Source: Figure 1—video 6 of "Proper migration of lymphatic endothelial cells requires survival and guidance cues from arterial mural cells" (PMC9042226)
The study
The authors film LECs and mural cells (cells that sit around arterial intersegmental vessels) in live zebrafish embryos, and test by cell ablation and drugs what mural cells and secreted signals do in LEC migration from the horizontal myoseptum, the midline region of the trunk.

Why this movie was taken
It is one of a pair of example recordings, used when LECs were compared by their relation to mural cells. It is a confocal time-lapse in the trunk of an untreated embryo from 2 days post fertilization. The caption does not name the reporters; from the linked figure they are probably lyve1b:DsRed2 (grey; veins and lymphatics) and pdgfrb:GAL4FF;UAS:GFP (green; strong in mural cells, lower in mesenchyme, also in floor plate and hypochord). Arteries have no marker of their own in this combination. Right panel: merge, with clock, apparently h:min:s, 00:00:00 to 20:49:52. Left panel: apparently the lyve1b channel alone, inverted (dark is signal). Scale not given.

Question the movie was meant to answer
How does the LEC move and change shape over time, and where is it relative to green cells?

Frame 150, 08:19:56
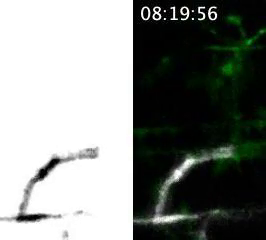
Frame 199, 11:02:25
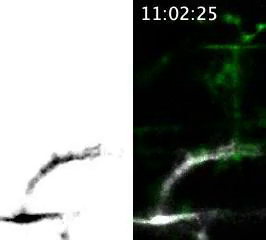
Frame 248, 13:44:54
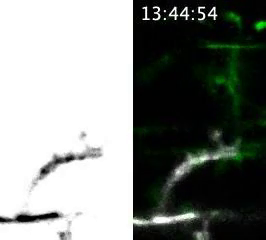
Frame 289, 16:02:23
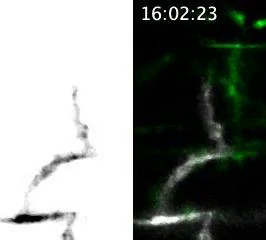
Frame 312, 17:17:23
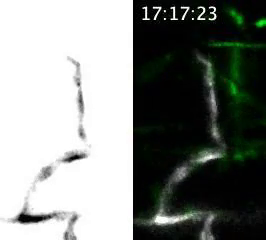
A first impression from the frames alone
The LEC front stalls for hours beside the strand and turns dorsally only after a mural-like cell has condensed on it. Seen: the tip reaches the pdgfrb-positive patch by about 8:20 and gains little until about 14:22. Meanwhile the strand sharpens and diffuse signal gathers into a body with processes. A sprout then extends quickly to about 16:39. Inference: the front may be waiting for a local state of the artery or mural cell, such as a secreted cue or matrix change, rather than for its own motility, since it keeps probing during the stall. The sprout rises beside the strand and not on it, which favours a short-range diffusible cue or a thin process over crawling on the bright mural process. An unmarked artery could drive both events, and one cell cannot establish cause.

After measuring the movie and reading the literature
Lymphatic sprout waits hours at one level
In one of two comparable movies a growing zebrafish lymphatic cell held for at least five hours level with the floor of the neural tube, then grew on quickly; a nearby mural-like cell was settling over the same hours, but the new sprout began before that finished, so no cause is shown.

What cannot be tested here comes first. Cause would need ablation of this mural cell, an arterial marker and many segments; I have one cell, and one timed comparison.

A lymphatic endothelial cell leaves the horizontal myoseptum and climbs past the notochord and neural tube. In this movie it rises for four hours, slows, then holds. The front stays within five pixels from about 7 to 12 h, gains little until about 14 h, then rises 75 pixels in 2.5 h. The hold survives a threshold sweep, though its onset shifts at the strictest setting. The stall is real.

Two parts of the first description need correction. The tip does not turn: it probes along the green foot until 11-12 h, a side branch arises behind it, and the old tip withdraws. Nor does the branch wait for a condensed mural-like cell. A pdgfrb-positive body is there from frame 1; it descends from about 10.7 h, and a bright spot grows on the strand. The branch clears noise at about 12.0 h, when the strand is mostly bright but the spot, half-formed at about 14 h, is not. Some strand sharpening may be focal or reporter change.

Video 5, the paper's interacting example, has its floor-plate bands at the same rows. Its cell slows there but crosses in 2.7 h against 8.7 h here, with a green strand above it from the start. That is about 6 of the 8 extra hours. The rest goes against a pure pause: the video 6 cell is also slower just below and above the band, and video 5's later speed depends on threshold. Video 4 speaks against a simple gate, since its cell waits near mural cells already bright. Videos 1-3 show no clear hold by eye.

The paper knows this cell is slow: video 6 is its no-interaction example, and Figure 1G plots longer duration. It proposes mural cells as an accelerator supplying Cxcl12 and Vegfc. Not found there are the level of the hold and its order against condensation. The green change fits reported differentiation of perivascular fibroblasts into pericytes.

My inferred reading is a hard zone at floor-plate level, passed sooner when support ahead is mature (about 40%). A shared developmental clock is the main rival (about 30%); a strict mural gate is unlikely (about 10%). A diffusible cue cannot be told from a thin process: the projected gap is about 20 pixels during the hold and closes by 16 h.

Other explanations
1. Strict mural gate, as first written (turn only after condensation): about 10%. For: the burst follows body descent and strand brightening. Against: branch at about 12.0 h, condensation half-complete at about 14 h; long waits near mature mural cells in video 4.
2. Shared clock: unmarked artery or tissue maturation drives both changes with no mural-to-LEC signal: about 30%. For: many green structures change together, and mural differentiation in this window is normal development. Against: in the paper's aISV ablation LEC migration progresses if mural cells remain, though not in this segment.
3. Exploratory error: the tip follows a longitudinal path, fails, and a rear branch takes over: about 15% as sole cause. For: the tip probes to x 125-130 then withdraws. Against: it describes how the hold ends more than why.
4. Imaging (focus or faint signal hides a continuing front): about 5%. For: onset shifts at the strictest threshold, and z motion cannot be ruled out in a projection. Against: LEC sharpness is steady from 6 h and a hold remains at all but the strictest threshold, where the front reads low until 12.4 h.
Diffusible cue versus thin process: cannot be separated. Projected gap is about 20 px during the hold, 15 px at 15.3 h and 0-2 px from 16.1 h; faint green and depth are ignored.

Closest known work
Nearest, PMC9042226 (source, opened): same movie and same general claim that mural contact goes with faster migration and mural cells secrete cues. Left as new: where the extra hours fall in this one track, the side branch replacing the tip, and its order relative to mural condensation.
PMC7644104 (opened, passages): sclerotome-derived perivascular fibroblasts on ISVs become pericytes between 54 and 73 hpf, upregulating pdgfrb reporters and extending processes round the ISV. This makes the green cell change ordinary mural differentiation; LECs are not part of the passages read.
PMC7264274 (abstract only): fibroblasts and neuronal structures are local sources of Vegfc-processing components; no pause described in the abstract.
PMC6397306 (abstract only): VEGFC modelling of parachordal cells after 48 hpf; no pause or mural cells in the abstract.
Bussmann 2010 and Cha 2012 seen only as cited in the source. Searches for LEC pausing, floor plate and netrin/motoneuron guidance gave no direct match in titles and abstracts.

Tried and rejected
Rejected whole-field drift as the source of the stall or body descent. Rejected a one-threshold effect for the hold. Dropped an earlier claim that the two LECs differ only by a pause: the same sweep shows video 6 also slower just below and just above the band. Early tip tracking in video 5 was contaminated by yellow mural pixels; a contiguous-column front was used instead, and its upper rows stay threshold-sensitive. In a check 'sprout top' rows of 45-46 are the dorsal line, not LEC. Video 1 and 3 kymographs mix vessels and are too coarse to time a hold. The 'mural cell arrives' reading was rejected: a green body is present from the first frame and shifts down the strand.

